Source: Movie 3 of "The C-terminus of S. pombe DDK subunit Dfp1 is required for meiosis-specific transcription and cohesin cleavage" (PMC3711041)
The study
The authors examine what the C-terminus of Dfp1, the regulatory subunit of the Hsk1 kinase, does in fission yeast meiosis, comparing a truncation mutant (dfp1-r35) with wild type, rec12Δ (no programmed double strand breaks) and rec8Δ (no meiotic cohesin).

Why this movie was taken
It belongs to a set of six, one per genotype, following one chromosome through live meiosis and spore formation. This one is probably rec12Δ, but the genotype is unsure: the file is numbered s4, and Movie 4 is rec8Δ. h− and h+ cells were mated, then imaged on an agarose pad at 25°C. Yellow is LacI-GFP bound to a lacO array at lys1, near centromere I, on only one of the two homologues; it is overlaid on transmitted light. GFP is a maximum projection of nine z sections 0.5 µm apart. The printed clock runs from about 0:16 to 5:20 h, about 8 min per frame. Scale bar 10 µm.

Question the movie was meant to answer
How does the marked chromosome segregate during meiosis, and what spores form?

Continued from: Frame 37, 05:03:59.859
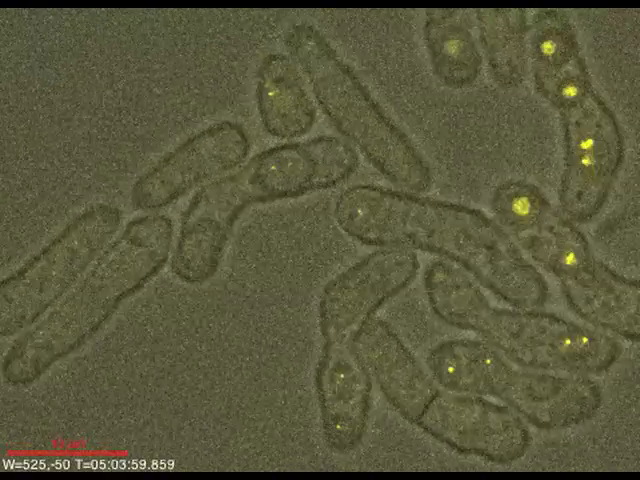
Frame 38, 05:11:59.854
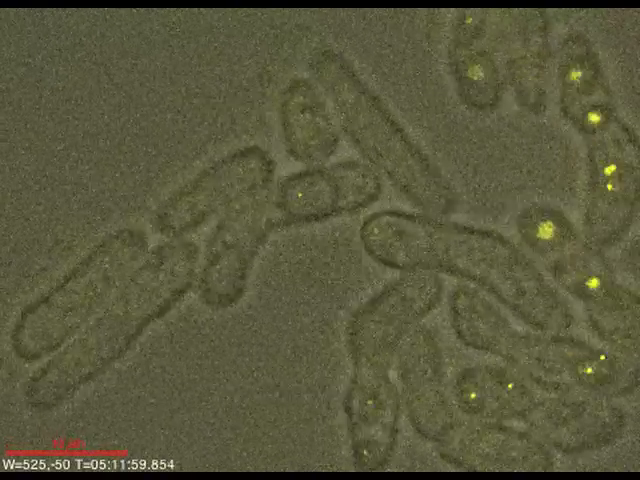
The bent left zygote is keeping its presumed spores for another 8 min, and the outline around the marked chromosome is now a thicker, closed ring. Only one LacI-GFP dot remains clear inside it. The fainter sister lay inside the same outline in the preceding frames, so it has probably gone out of focus, and enclosure of both sisters in one spore remains possible but unproven.

The middle zygote's loci stay about 1.6 µm apart, but their axis has turned by roughly 35°. Nuclei drifting or rotating after spindle breakdown would explain this. The lowest zygote's pair holds near 3.2 µm, with dark outline around the locus nearer the tip, and the narrow, bent zygote keeps its upper point.

The uppermost zygote shows only a weak haze near its last locus position, so its stage stays unresolved. In the four-body zygote a contour still borders the second body, consistent with a spore edge, though focus is uneven.

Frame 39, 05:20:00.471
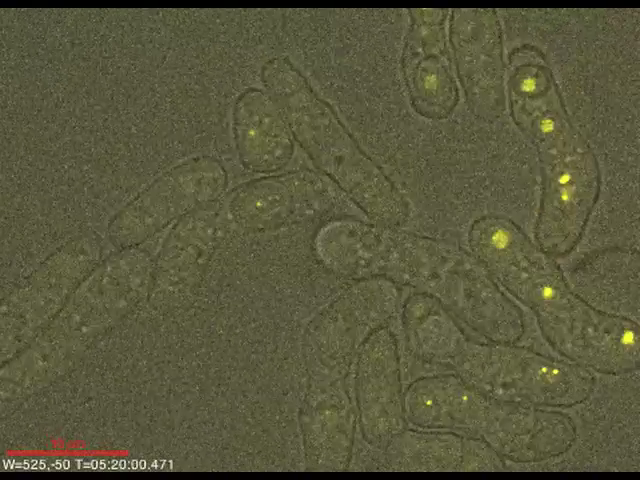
Several zygotes are sporulating. In the four-body zygote a rounded, closed contour surrounds the body at the upper tip, joining the one followed around the second body, and in the neighbouring cut-off zygote another surrounds a diffuse LacI-GFP patch. Forespore membranes enclose nuclei, so these signals are probably LacI-GFP-filled products of meiosis II, although a spore can also trap an aggregate. In the middle zygote a rounded outline is now visible in the half holding the dotless patch, perhaps its first spore boundary. Focus differs between frames, so edges newly sharp here may be older.

The bent left zygote still has one clear dot within its oval contour; its other contours are blurred, so its spore number stays unsettled.

The middle zygote's loci moved from about 1.6 to 0.9 µm apart and their axis turned again, as unanchored nuclei would; the lowest pair holds near 3 µm. The uppermost zygote shows no clear locus, so its stage remains unknown.

The septated, unmarked cell now appears as separate daughters, one swung upright beside the narrow, bent zygote, so mitotic growth continues among the sporulating cells. The middle zygote's sisters-together-then-apart sequence fits retained centromeric cohesion, as expected in rec12Δ.

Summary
Fission yeast zygotes pair homologues while dynein sweeps the nucleus, separate homologues in meiosis I with sisters held by Rec8, then split sisters in meiosis II and package the products as spores. LacI-GFP followed one homologue's sister centromeres near lys1. At 0:16 most zygotes held one dot, and several moved it micrometres. In the middle zygote, presumed nuclei stood about 12 µm apart by 0:56, with the array signal in only one. Its sisters were resolved by 1:36 and about 2.9 µm apart at 1:44. The lowest zygote's dot became two, 6.4 µm apart, at 1:36, and the bent left zygote's lay 5.4 µm apart at 1:44. Separations then shrank, probably because spindles had disassembled. Focus was lost from about 2:16 to 2:40. The uppermost zygote kept one moving dot whenever visible, last clearly at 5:04. Probable spore contours appeared in a four-body zygote by 2:56, in the bent left zygote from about 4:16, and in the lowest from 4:48. One unmarked cell grew from about 11 to 17 µm, laid a septum by 4:56 and divided mitotically.

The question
The movie answers partly. The middle zygote gives the best case: both sisters went to one pole (0:56 to 1:12) and separated later (1:36 to 1:52), a reductional first division followed by an equational second. This shows working centromeric cohesion and fits rec12Δ; the numbering of the paper's movie files, with Rec8-GFP starting one file late, also makes this Movie 3, rec12Δ. The lowest and bent left zygotes split their sisters without a visible two-nucleus stage, so an equational first division remains possible. Other rec12Δ work found it frequent when Sgo1 was also missing (PMC8061696), which makes meiosis II likelier. Homologue missegregation cannot be scored because only one homologue is marked. Several zygotes sporulated, the bent left one with probably three outlines, one around both sisters; spore number, viability and chromosome content remain unresolved.

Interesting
The middle zygote's opposite nucleus lost its diffuse LacI-GFP around 1:36 and regained it by 1:44 to 1:52, and the lowest zygote lost its halo at 1:36 too. This may be the brief nuclear protein leakage known from anaphase II (PMC4735346). Confidence is low to moderate, because focus changed. Imaging NLS-mCherry with a spindle marker every minute would test it.

Separated sister loci drew closer: the bent left zygote's from 5.4 to about 1.5 µm, the lowest's from 6.4 to about 3 µm. The bent left pair then lay inside one oval outline about 4.8 µm long, while the lowest pair had an outline around only one locus. Nuclei that drift together may be enclosed in one spore. Confidence in the approach is good, in shared packaging moderate, because spores may overlap in depth. Labelling the forespore membrane (Psy1) and nuclear envelopes would show it.

The uppermost zygote moved its locus for hours without resolving its sisters, while neighbours divided by 1:36. It may have mated later, been delayed before meiosis I, or stalled. Confidence in the delay is good, but not in the cause. Tracking tubulin and spindle pole bodies from cell fusion onward would distinguish these.

